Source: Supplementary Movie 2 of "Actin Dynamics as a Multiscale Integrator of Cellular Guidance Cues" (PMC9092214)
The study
The authors film actin in neutrophil-like cells exposed to electric fields and nanoscale surface texture, alone or combined, to see how cells handle several physical guidance cues.

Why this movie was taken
It is the case with ridges parallel to the field axis, for comparison with flat resin. A differentiated HL60 cell expressing YFP-actin (brighter where there is more actin) sits on fibronectin-coated resin ridges, 300 nm wide and 1.5 µm apart, in medium with 1 µM fMLP. A horizontal 10 V/cm field has its cathode on the left before time 0 and on the right after reversal at time 0. Single panel, spinning-disk confocal, 60× objective, one image every 2 s; the clock runs from -2 to 10 min. Scale bar 10 µm. The first frame is tinted blue and the last red; this probably marks before and after reversal, not a second marker.

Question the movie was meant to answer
On ridges parallel to the field, what happens to the cell's actin, shape and movement, if anything, when the field is reversed?

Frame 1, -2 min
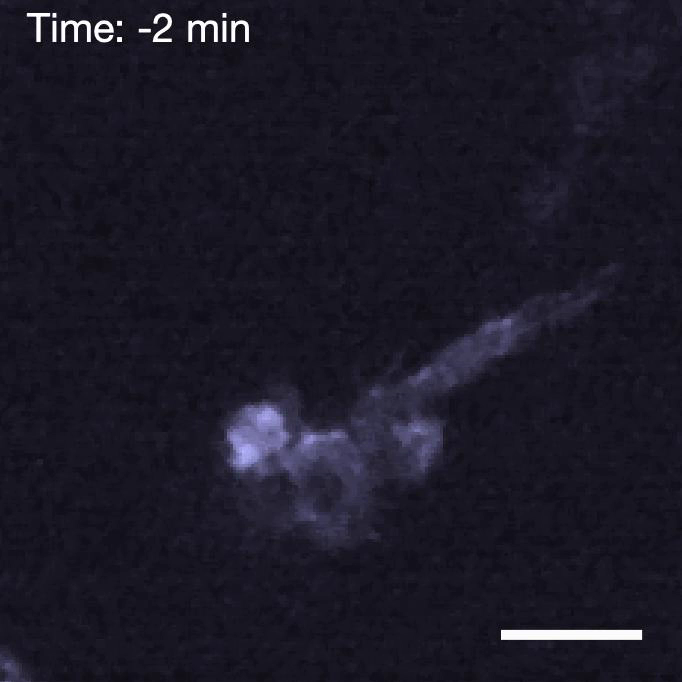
A neutrophil-like HL60 cell crawls by dividing labour between two ends. In such cells generally, Rac and Arp2/3 drive branched actin assembly at the front, while RhoA and myosin II contract the rear into a uropod. Uniform fMLP keeps this machinery excitable through its G-protein-coupled receptor but gives no direction. Direction must come from the field, which usually draws these cells toward the cathode (PMC8379007). Ridges would add a two-way cue: in other work they confine actin waves to narrow strips along their length (PMC8942472), and in this study's companion movies of cells on ridges the actin is striped about every 1.3 µm. This cell's actin shows no stripes, so it probably sits on flat resin, although the movie is filed as the ridge case. Reversing the field would then ask whether the cell can move its front to the opposite end when the field is the only directional cue.

Two minutes before reversal, the cell appears already polarized along the field: YFP-actin is most concentrated in a compact lobe at the cathode-facing end, probably the leading protrusion. Behind it, a dimmer body surrounds an actin-poor area, perhaps the nucleus or a vacuole, and a smaller actin-rich lobe sits on the anode side. A thin process about 20 µm long extends toward the anode, probably a stretched, still-adherent tail, though it could belong to a touching neighbour. It lies oblique to the field. One frame cannot establish movement.

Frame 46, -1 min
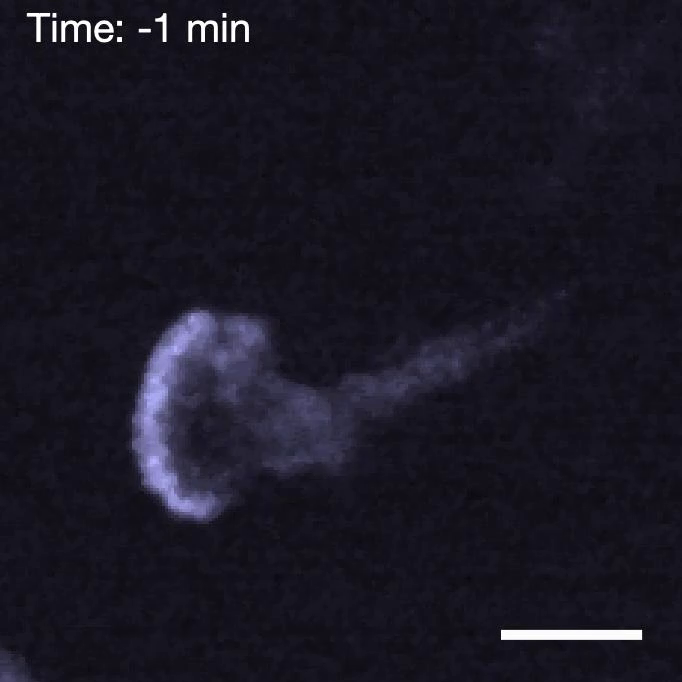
The cell consolidates its front toward the cathode. The compact actin lobe opens into a ring, merges with a second loop behind it, and then loses actin on its rear side, leaving a continuous arc about 15 µm wide facing the cathode. This looks like an excitable actin wave: Arp2/3-driven assembly spreads outward while the zone behind it disassembles or becomes refractory, and the field probably favours survival of the cathodal side. The actin-poor area I suggested might be nucleus or vacuole was more likely the interior of such a ring.

The front advances about 6 µm, so the cell is truly migrating. The anode-side lobe disappears, and the tail tip follows by about 4 µm while dimming, supporting a retracting tail of this same cell. Myosin II contraction probably helps, though it is not labelled. The arc stays smooth and unbroken across its whole width, with no stripes along the field axis, which supports a flat surface under this cell.

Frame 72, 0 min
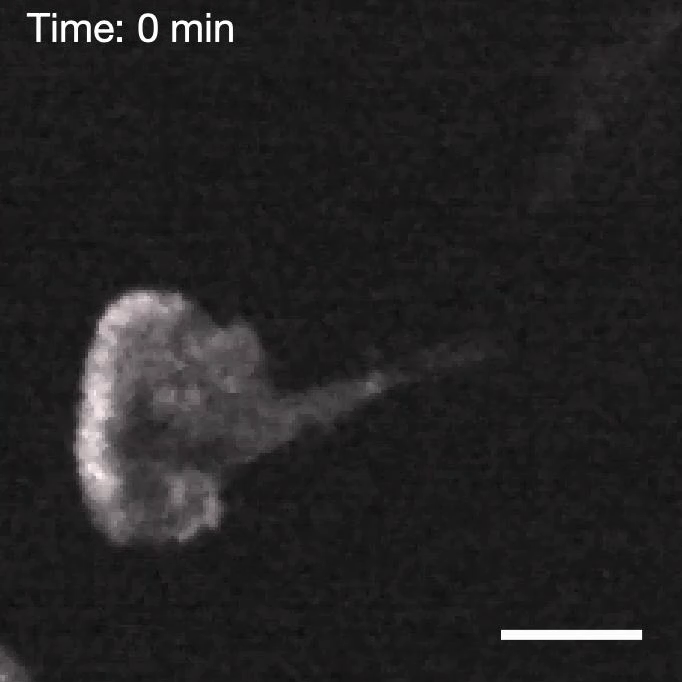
The field reverses during this interval, but the cell keeps its old front for at least the first 20 to 25 s. The actin arc, now facing the anode, advances about 4 µm at much the same speed before and after the switch, and widens from about 15 to 18 µm. Its assembly is therefore not immediately tied to field direction. Probably Rac and Arp2/3 feedback, with nucleators already at that edge, sustain it while the field sensor re-orients.

The rear still behaves as a rear: the body tapers into a thinner tail, whose tip shortens by about 6 µm, consistent with continued contraction and detachment.

On one flank, a small actin-rich lobe forms behind the arc's end, its outer edge facing the new cathode. It could be an early response, but it began around the time of the switch and may simply be the arc curling round. The tint changes at reversal, so I compare actin distribution rather than brightness.

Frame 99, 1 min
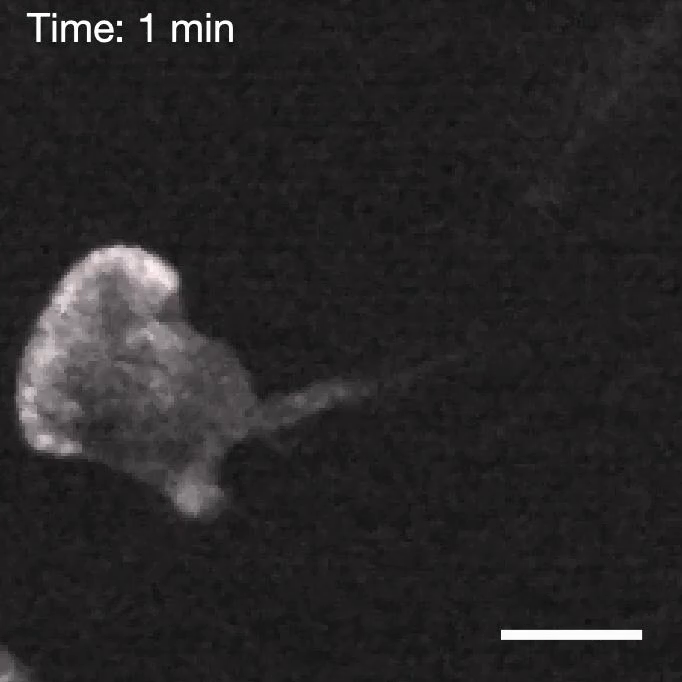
The cell begins to steer its existing front rather than build a new one at its rear. From about 20 to 76 s after reversal, the actin arc still advances about 4 µm toward the new anode without slowing, but its two ends diverge. One end first narrows to a point, then gains a dense actin band that rounds the cell's shoulder and bulges toward the new cathode. The other withdraws as its flank loses actin and turns concave.

Field sensing probably now biases Rac and Arp2/3 activity along the established edge, favouring the end that can swing round. In other work, HL60 cells driven by light to make PIP3 at their insensitive rear also respond with U-turns, and the edges of the front are the easiest part to steer (PMC10553818). Spontaneous wave turning could look the same. The turn also carries the edge about 3 µm across the field axis.

The opposite flank's lobe shrinks to a stationary knob, probably a retained adhesion, so it was not a lasting new front. The tail shortens by about 4 µm and stays a tail.

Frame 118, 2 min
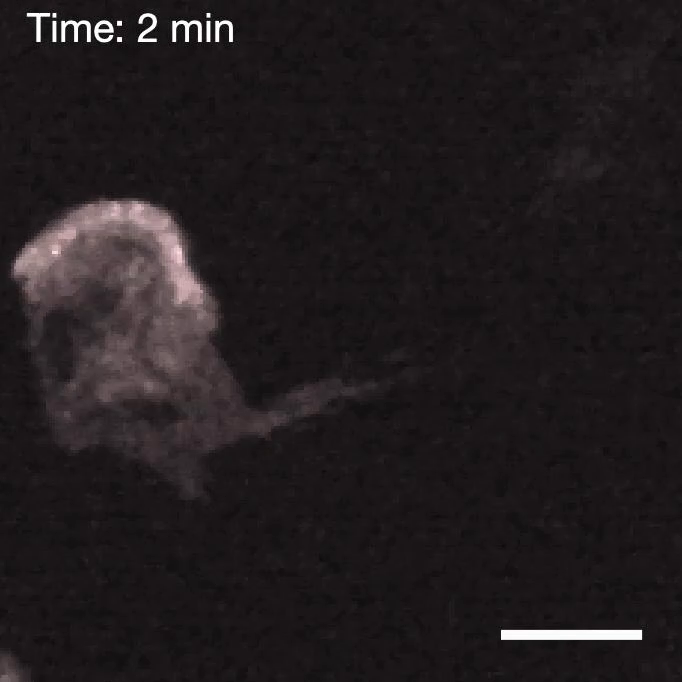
The cell continues its U-turn by relocating its front along the membrane, and the leading edge now faces mostly across the field rather than toward the anode. The arc creeps almost 1 µm further toward the new anode until about 100 s after reversal, but it has already broken on that side. A gap opens with an actin-poor zone behind it, the isolated far segment fades, and that edge retracts by about 2 µm. The surviving arc pushes about 3 µm across the field axis. Late in the interval its other end extends down the new-cathode flank, filling the earlier notch and advancing about 2 µm.

Loss before gain suggests that Rac and Arp2/3 activity is probably withdrawn from the anodal edge, freeing actin and regulators for the cathodal end. A refractory zone behind a spontaneously turning wave could produce the same order, but continued turning in one direction makes field steering more likely. In giant Dictyostelium cells on flat surfaces, actin waves also turn continuously through a U-turn after reversal, whereas on ridges they switch direction directly (PMC8942472), so this turn fits a flat surface.

The retained knob dims to a point and the tail shortens by about 3 µm, so the rear is still not converting into a front.

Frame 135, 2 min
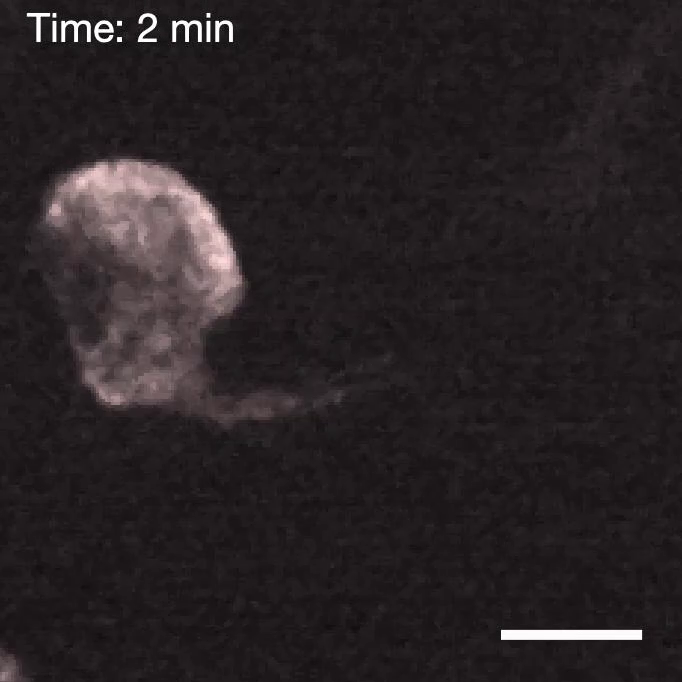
The cell now carries its turned front toward the new cathode while its body catches up. The arc's cathodal end pushes out first, advancing about 4 µm along the upper flank and overhanging a narrowed neck. Only late in the interval does the anodal end lose its actin and withdraw by about 2 µm. This reversed order weakens my earlier idea that losing actin at one end frees resources for the other. More likely, field-biased Rac and Arp2/3 activity extends one end while local inhibition shuts down the other. The front also gains about 3 µm across the field axis.

The rear spike retracts completely early on, and the body's rear edge then moves in by about 3 µm. Actin becomes denser along that rear margin; because the margin is retreating, this probably reflects myosin-driven cortical compaction rather than a new front. The tail shortens by about 2 µm and still points toward the new cathode, so front and tail now share that side, as expected midway through a U-turn.

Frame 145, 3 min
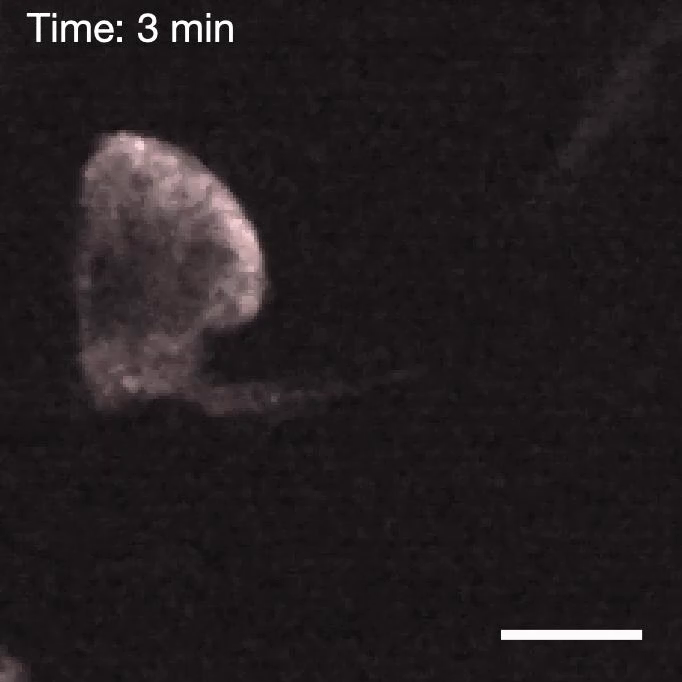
The cell now translates toward the new cathode, with front and back moving together instead of one before the other. The cathodal edge advances steadily by about 1.5 µm and the front pushes about 2 µm across the field axis, while the anode-facing flank of the head withdraws by nearly 3 µm and straightens. The broad actin sheet behind the front thins, leaving a wide actin-poor interior and a dense band concentrated at the cathode-facing margin. Arp2/3-driven assembly is probably confined to that margin, while older network behind it disassembles and the anodal cortex contracts.

The rear corner stays in place and the margin between it and the tail becomes concave, as if tension were pulling between two adhesions. The dense rear margin I noted earlier fades without protruding, further evidence against a new front there. The tail straightens but does not clearly shorten, so adhesion probably still resists contraction and the U-turn remains incomplete.

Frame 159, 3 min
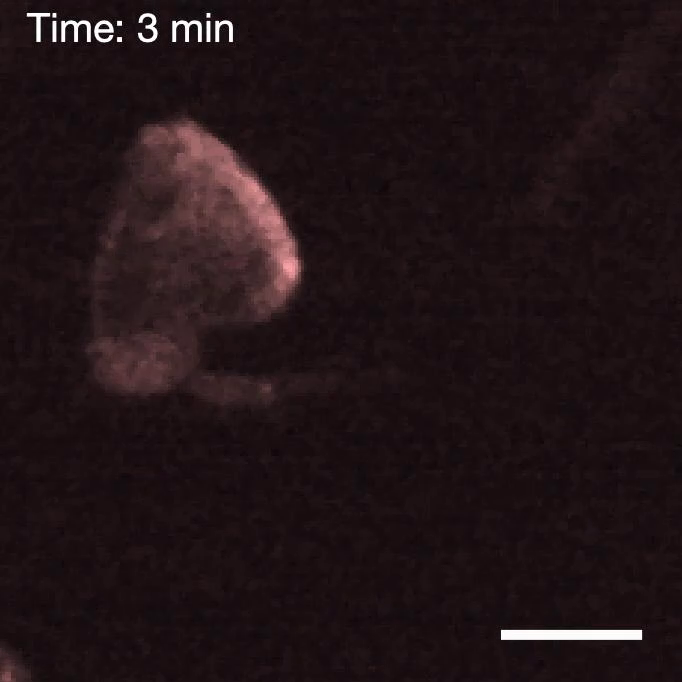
The cell sharpens its new polarity: the front narrows to a rim facing obliquely toward the new cathode, and the rear gathers into a uropod-like knob. The actin band advances about 2.5 µm cathodally and 1 µm across the field axis, ending densest near its cathodal tip. Behind it, a broad actin patch briefly spreads inward, then breaks up. The anodal shoulder then loses its density and withdraws by about 3 µm. Arp2/3 assembly is probably favoured at the cathodal edge while older network disassembles.

The pointed rear corner lets go early and rounds up, lying behind a constricted neck. Myosin II contraction and adhesion release probably drive this, so the corner I described as fixed was only temporarily anchored. The tail barely shortens and still points cathodally, leaving the U-turn unfinished. The tint also shifts here, well after reversal, so it does not simply mark reversal, and overall dimming cannot be read as actin loss.

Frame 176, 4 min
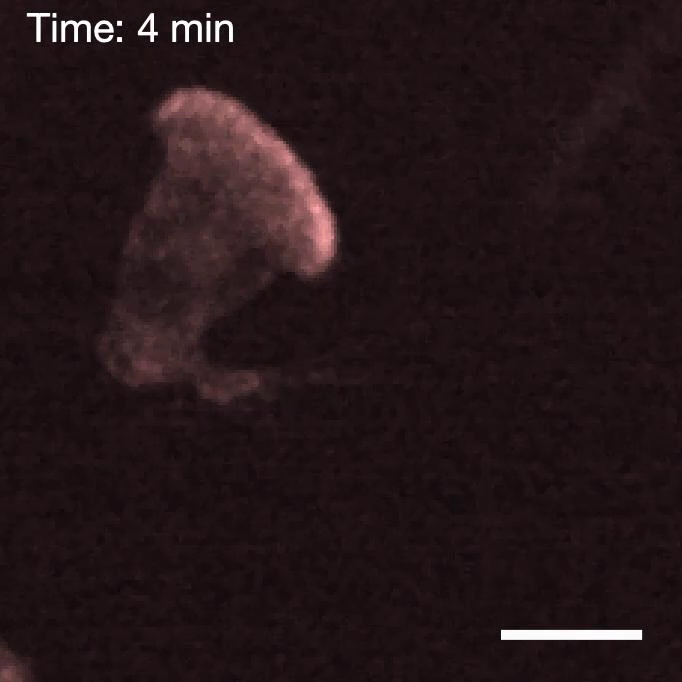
The cell now crawls along its new axis rather than turning further: its front keeps nearly the same oblique orientation, advancing about 2.5 µm toward the new cathode and 2 µm across the field axis. Continued travel at this angle shows that the field does not impose strict alignment here.

YFP-actin first tightens along the rim as a small lobe at its anodal end disappears. The front then thickens inward, and its anodal end regains actin and rounds out, so both ends overhang the body. Arp2/3-driven assembly has probably re-expanded along the whole edge, so my picture of shutdown at the anodal end needs softening: that loss was temporary.

The flanks behind the front draw inward, perhaps through contraction, merging the neck into a tapered body. The rear knob follows by less than 1 µm, so the cell stretches. The tail's base bunches up, but its faint distal part still points cathodally, probably resisting retraction.

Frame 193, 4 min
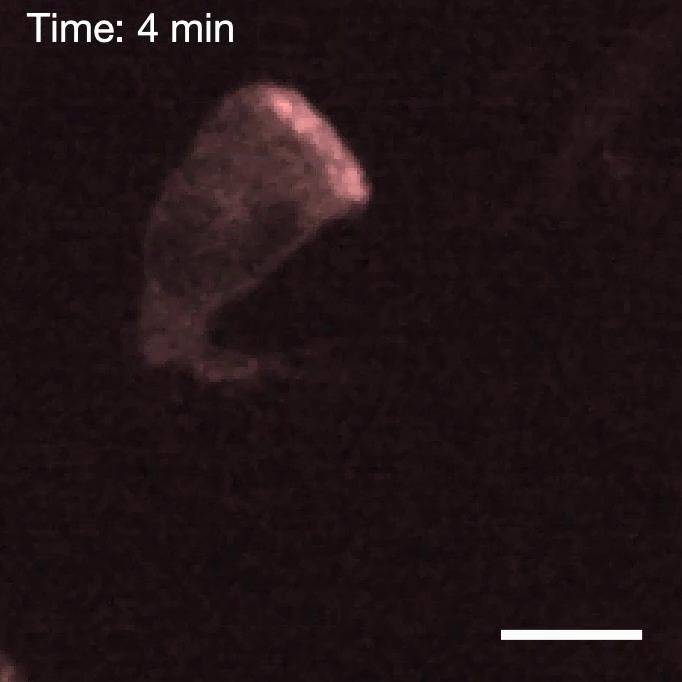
The cell narrows its front and brings up its rear, changing from a hammerhead into a compact, tapered form. The front still advances about 3 µm along its oblique heading, but its actin-rich edge shortens from about 16 to 11 µm as both overhanging ends are lost. The corner near the new cathode sharpens and its overhang shrinks first; the anodal shoulder then loses actin and folds into a smooth flank, so its recovery in my last note was temporary. Arp2/3-driven assembly is probably being confined to the middle of the edge by inhibition or membrane tension from the sides. Because the front trims from both ends, field bias alone does not explain it.

The rear knob now moves about 3 µm cathodally, relieving the earlier stretch and probably reflecting adhesion release with myosin II contraction. The distal tail fades, but its short base still points cathodally. The heading remains oblique to the field.

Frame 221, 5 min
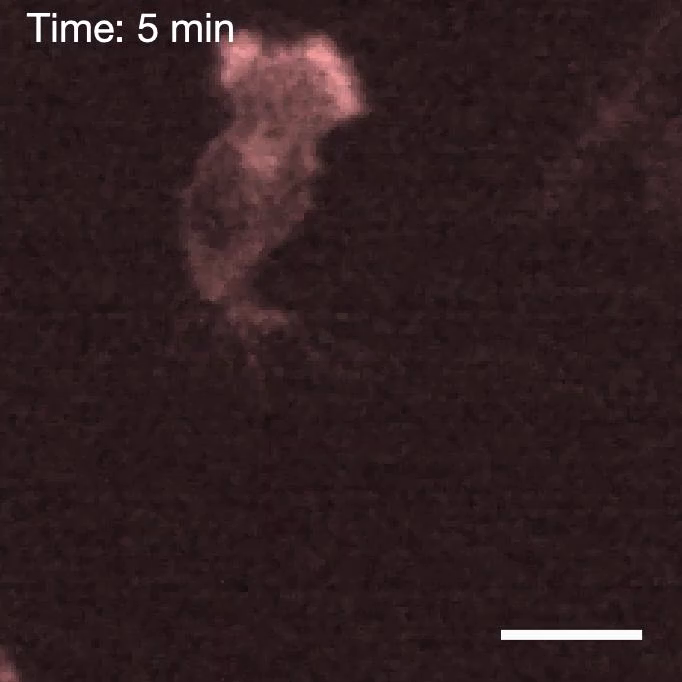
The cell's front divides into two competing protrusions, and the one nearer the new cathode loses. The compact actin edge notches near its middle, so my idea that assembly was being confined there does not hold. One lobe spreads across the field axis and curls toward the anode while the cathodal lobe shrinks, dims and folds into the flank. In HL60 cells, Rac at the front triggers its own local inhibition, which destabilizes fronts and lets them explore (PMC10553818); that could split this edge, with the lobes then competing for shared regulators or against membrane tension. The field does not dictate the winner.

The surviving cap then regains density on its cathodal side and pushes about 1.5 µm that way, before thinning in the middle into two dense regions. The bias may therefore be re-acting on a front that keeps splitting on its own.

Overall the front gains about 3.5 µm across the field but almost nothing cathodally. The rear swings about 3 µm cathodally and 4 µm across, turning the cell nearly perpendicular to the field. The knob tapers and the tail base follows, trailing thin strands, probably retraction fibres left as adhesions yield to contraction.

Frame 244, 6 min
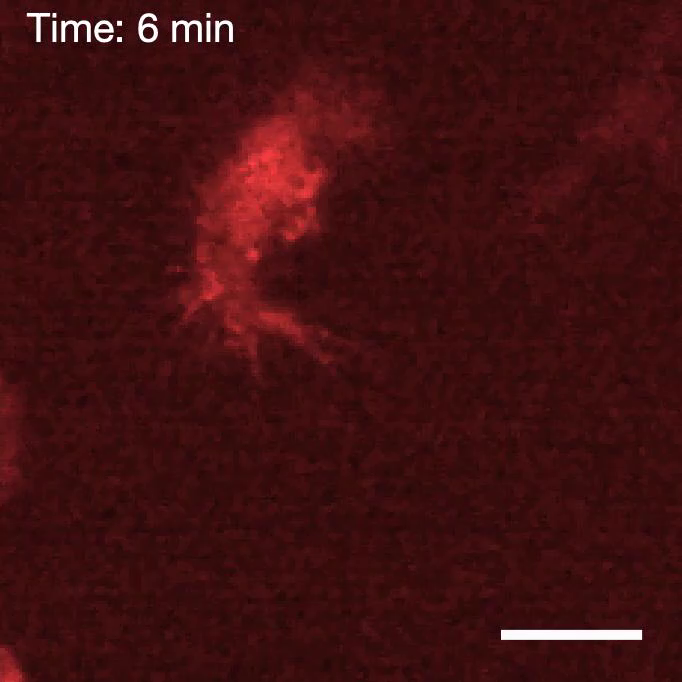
The cell loses its front across the field and becomes a shorter, more rounded body, so the advance stops. The two dense regions at the leading edge fade as a patch in the neck thickens; the front then narrows to a small, dense cathode-facing knob, which disperses late. The sharply outlined front ends about 5 µm further back, with only a diffuse haze beyond it. Arp2/3-driven assembly has probably failed at the old edge and the cortex pulled inward, but background also rises and outlines soften over these seconds, so a focus shift toward the substrate, or a front lifting off it, contributes to the blur.

Actin-rich bumps appear on the cathodal flank as the old front fades, perhaps the start of another steering attempt, though they have not yet advanced appreciably.

The rear stays put, so the shortening comes from the front. Fine actin spikes splay from it toward both poles, some along the faint strands seen before. They are probably retraction fibres still holding the rear, made clearer by focus, though new filopodia are possible.

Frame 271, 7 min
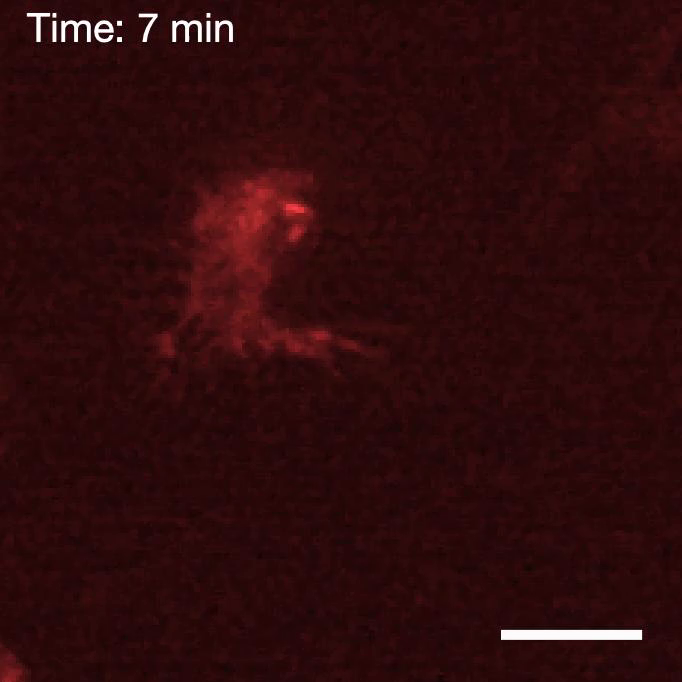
The cell's old front collapses while its former rear becomes a more persistent base reaching toward both poles. The haze beyond the front disappears by mid-interval and the sharp front edge falls back by about 4 µm, which favours true withdrawal, although a focus shift could still contribute. The cathodal flank's bumps fade early, so that steering attempt failed. Two compact actin foci appear near there only at the end, perhaps a new burst of Arp2/3-driven assembly, but they have not yet moved the edge.

The cathode-facing process at the base forks, gains about 2–3 µm and swings nearly parallel to the field. Its growth without matching body retreat weakens my view of these spikes as simply retraction fibres; at least this one is probably protrusive. Actin-bearing strands also persist toward the anode, a few parallel to the field but most splayed obliquely, so they show no common track. The stronger cathodal process may reflect field bias. Lower background accompanies the final dimming, so it cannot be read as actin loss.

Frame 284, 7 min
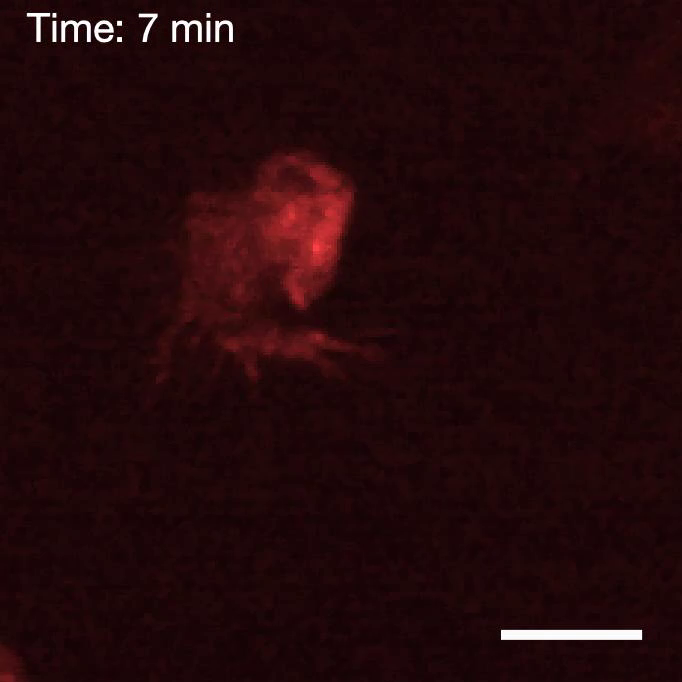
The cell builds a new front facing the cathode, from its flank rather than its former rear. The two actin foci merge into a dense band running about 5 µm down the flank toward the base, which then widens into a sheet. The edge gains about 3 µm cathodally and bulges about 1 µm across the field axis. This supports a self-propagating burst of Arp2/3-driven assembly, with the actin-poor hollow in the upper lobe probably marking the zone behind its outward-moving wave.

A smaller actin patch also ignites on the anodal shoulder but fades within about 15 s without moving the edge. Excitability thus seems present on both sides, with the field probably favouring the cathodal burst, although one contest could be chance.

The anodal flank has not withdrawn, so the cell is spreading rather than translating. The base's cathodal process stalls as the neck above it loses actin; I gave it too much weight as a field-biased protrusion, and it may be mainly an adhesive anchor.

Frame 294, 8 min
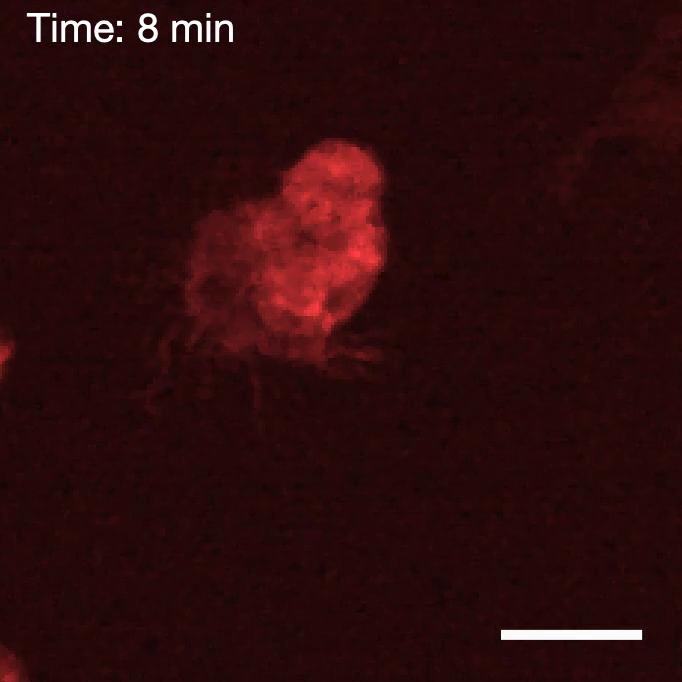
The cell commits to the cathode-facing front that began on its flank, and its upper part now translates instead of only spreading. The dense actin band first spreads into the upper cathodal corner while the hollow lobe beside it collapses. The upper lobe's anodal side withdraws by about 2 µm, and the cathodal edge gains about 2 µm. Arp2/3-driven assembly has probably taken over the corner as the older network disassembles.

The front then splits into two lobes with a shallow notch, but both survive. The upper lobe rounds out across the field axis by about 1 µm, late on. The lower lobe opens an actin-poor hollow behind a thin rim, then partly refills as its sheet reaches the base and closes the gap there. This again fits excitable waves, with the field probably biasing where they persist.

The base's dense bar fades and its cathodal process shortens slightly, strengthening the anchor reading. The lower anodal flank and its strands stay put, so the rear has not yet released.

